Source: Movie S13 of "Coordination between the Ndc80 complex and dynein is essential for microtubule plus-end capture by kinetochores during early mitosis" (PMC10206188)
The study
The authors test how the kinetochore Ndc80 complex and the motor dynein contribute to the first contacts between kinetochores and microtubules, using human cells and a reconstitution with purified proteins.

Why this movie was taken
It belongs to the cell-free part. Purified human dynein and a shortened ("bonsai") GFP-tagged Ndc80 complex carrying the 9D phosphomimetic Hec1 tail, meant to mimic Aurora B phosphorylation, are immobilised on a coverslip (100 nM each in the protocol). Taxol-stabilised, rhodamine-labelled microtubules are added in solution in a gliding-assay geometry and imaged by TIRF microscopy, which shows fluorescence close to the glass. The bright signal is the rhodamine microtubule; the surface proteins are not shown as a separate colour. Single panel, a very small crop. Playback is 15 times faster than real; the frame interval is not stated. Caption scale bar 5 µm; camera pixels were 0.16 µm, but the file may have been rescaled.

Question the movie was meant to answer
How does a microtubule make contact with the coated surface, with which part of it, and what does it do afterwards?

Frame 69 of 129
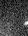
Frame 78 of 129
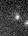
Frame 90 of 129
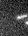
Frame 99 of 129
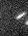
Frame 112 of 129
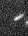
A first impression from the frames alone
One small contact holds a microtubule upright through several images before the shaft falls flat. Frames: a compact spot appears by 78 and stays within about 0.1-0.2 µm of one place at 85 and 88; at 90 a full-length line starts from close to that place. Inference: one end, or wall very near it, is captured while the rest points into solution, so end-first contact can come before lateral contact on a mixed dynein and 9D Ndc80 surface. Established knowledge: Ndc80 binds the lattice without a strong tip preference and dynein also binds the wall, so an end-first hold lasting several images is not what lattice affinity alone obviously predicts. A rod tumbling toward a surface may still often touch with an end for geometric reasons. Only one landing is seen, and neither the protein nor the polarity is known.

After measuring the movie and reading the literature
Microtubule caught by its end, then lies flat
In one of one landing shown in this movie, a microtubule appears as a fixed bright spot for about four to eight seconds and then lies flat from that point and glides with that end in front, which is the end-on landing the authors themselves show and count.

First, what could not be tested. The claim that end-first holding is a property of dynein plus Ndc80, rather than geometry, needs many polarity-marked landings on a passive tether and on each protein alone. These files cannot supply them, and dynein-only S9 is too crowded to serve. A repeat test came out against generality: my spot-then-line detector recovers this event but finds none among 14 new compact objects in S9-S12. It is a weak negative, since it misses one looser S11 case beside another filament.

The single observation is real, 1 of 1 landing. The file holds 31 different images, each repeated, and Fig. 6H dates them 2 s apart. On empty glass a compact spot appears and keeps the same peak pixel in three successive images (frames 78, 85, 88), at least 4 s and less than 8 s. In the next image a filament of 11-12 pixels lies flat, its left end about one pixel from the spot. Brightness at the spot falls then, so the spot became part of the shaft. The halo leaned up-left before; the shaft fell to the right. The held end later leads slow gliding, about 3.4 um/min.

Two corrections to the first reader. Polarity can be inferred: surface dynein moves microtubules plus-end first, so the held end is probably plus, as the caption says. And 'upright' is only approximate: the spot has about 0.7 of the flat filament's light, against 0.07-0.13 for a vertical rod in shallow TIRF. Deep illumination and per-image scaling may explain this, but the tilt is unmeasured.

Other movies do not repeat the fixed hold (0 of 4). In S11 one compact object becomes a line, but it moves between images; another moves and vanishes.

The paper already reports the finding. Fig. 6H is this landing, marked 'end-on', and Fig. 6I counts about 42% end-on among 51. Trials differ strongly (Fig. S6B). Fig. S5C shows capture by Ndc80 alone as stills, without landing scores. Related work I opened describes plus-end preference of coverslip-assembled yeast kinetochores with polarity-marked microtubules (PMC12833015), and tip holding by wall-binding Ndc80 and a motor (PMC6459870). Geometry with ordinary wall binding, perhaps with dynein running off minus-end contacts, remains the simplest cause, by inference. Only the hold time and brief pause of one filament are unmeasured in print, so the score is low.

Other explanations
Not mutually exclusive. (1) Geometry plus ordinary wall binding near an end. FOR: a tumbling rod often touches with an end; Ndc80 has no strong tip preference (PMC6459870). AGAINST: authors report only lateral landings on dynein alone, but I found no landing count for it. ~60% as sufficient cause; end-selective hold ~20%; undecided ~20%. The deciding test, many polarity-marked landings on a passive tether and each protein alone, cannot be run on these files.
(2) Survivor bias: dynein should run off minus-end contacts and keep plus-end ones. FOR: direction of dynein. AGAINST: no sliding seen during the hold. ~40% as contributor to the reported plus-end bias; inference only.
(3) Separate fragment beside a new filament. FOR: high spot flux. AGAINST: core brightness falls when the line appears. ~5%.
(4) Filament drifting through the field. FOR: S11 has a two-image spot that moves and vanishes. AGAINST here: peak pixel fixed in 3 of 3 images, line follows. ~3%.
(5) Repeated file frames: real, but three independent images remain; excluded.

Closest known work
PMC10206188 (source, opened): same event, same end-on claim, counted. PMC12833015 (passages opened): kinetochores assembled from yeast lysate on a coverslip capture Taxol-stabilised microtubules, with strong preference for plus ends, shown with polarity-marked microtubules; it credits Larson et al. 2025, which I did not find in the search or open. Same: end capture from solution by surface kinetochore material. Differs: whole yeast kinetochores, no dynein, flow. PMC6459870 (passages opened): CENP-E plus Ndc80 hold microtubule tips without end-specific proteins; reached by walking. PMC8050843 (passages opened): yeast Ndc80 nanobeads with Dam1, lateral and end-on strength. PMC6510761 (passages opened): kinesin gliding; landing rates measure density. PMC9259035 seen in search only. Left as new: only the hold time and pause of one filament.

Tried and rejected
First detector was dominated by gliding, crossing and swinging blurred filaments; no fractions taken. Second detector recovers S13 as positive control and the two lateral landings of S12, but misses the S11 case beside another filament, so its zeros are weak, especially in crowded S9 (28% of area occupied). Repeated frames, per-image scaling, separate fragment and drift were checked as above. My earlier statement that S11 repeats the fixed spot was too strong: its spot moves. My earlier statement about Ndc80-alone needed narrowing: Fig. S5C shows capture on Ndc80 alone, but no landing scores. Nine literature searches gave no passive-tether end-first statistics; that limits the search, not the literature.

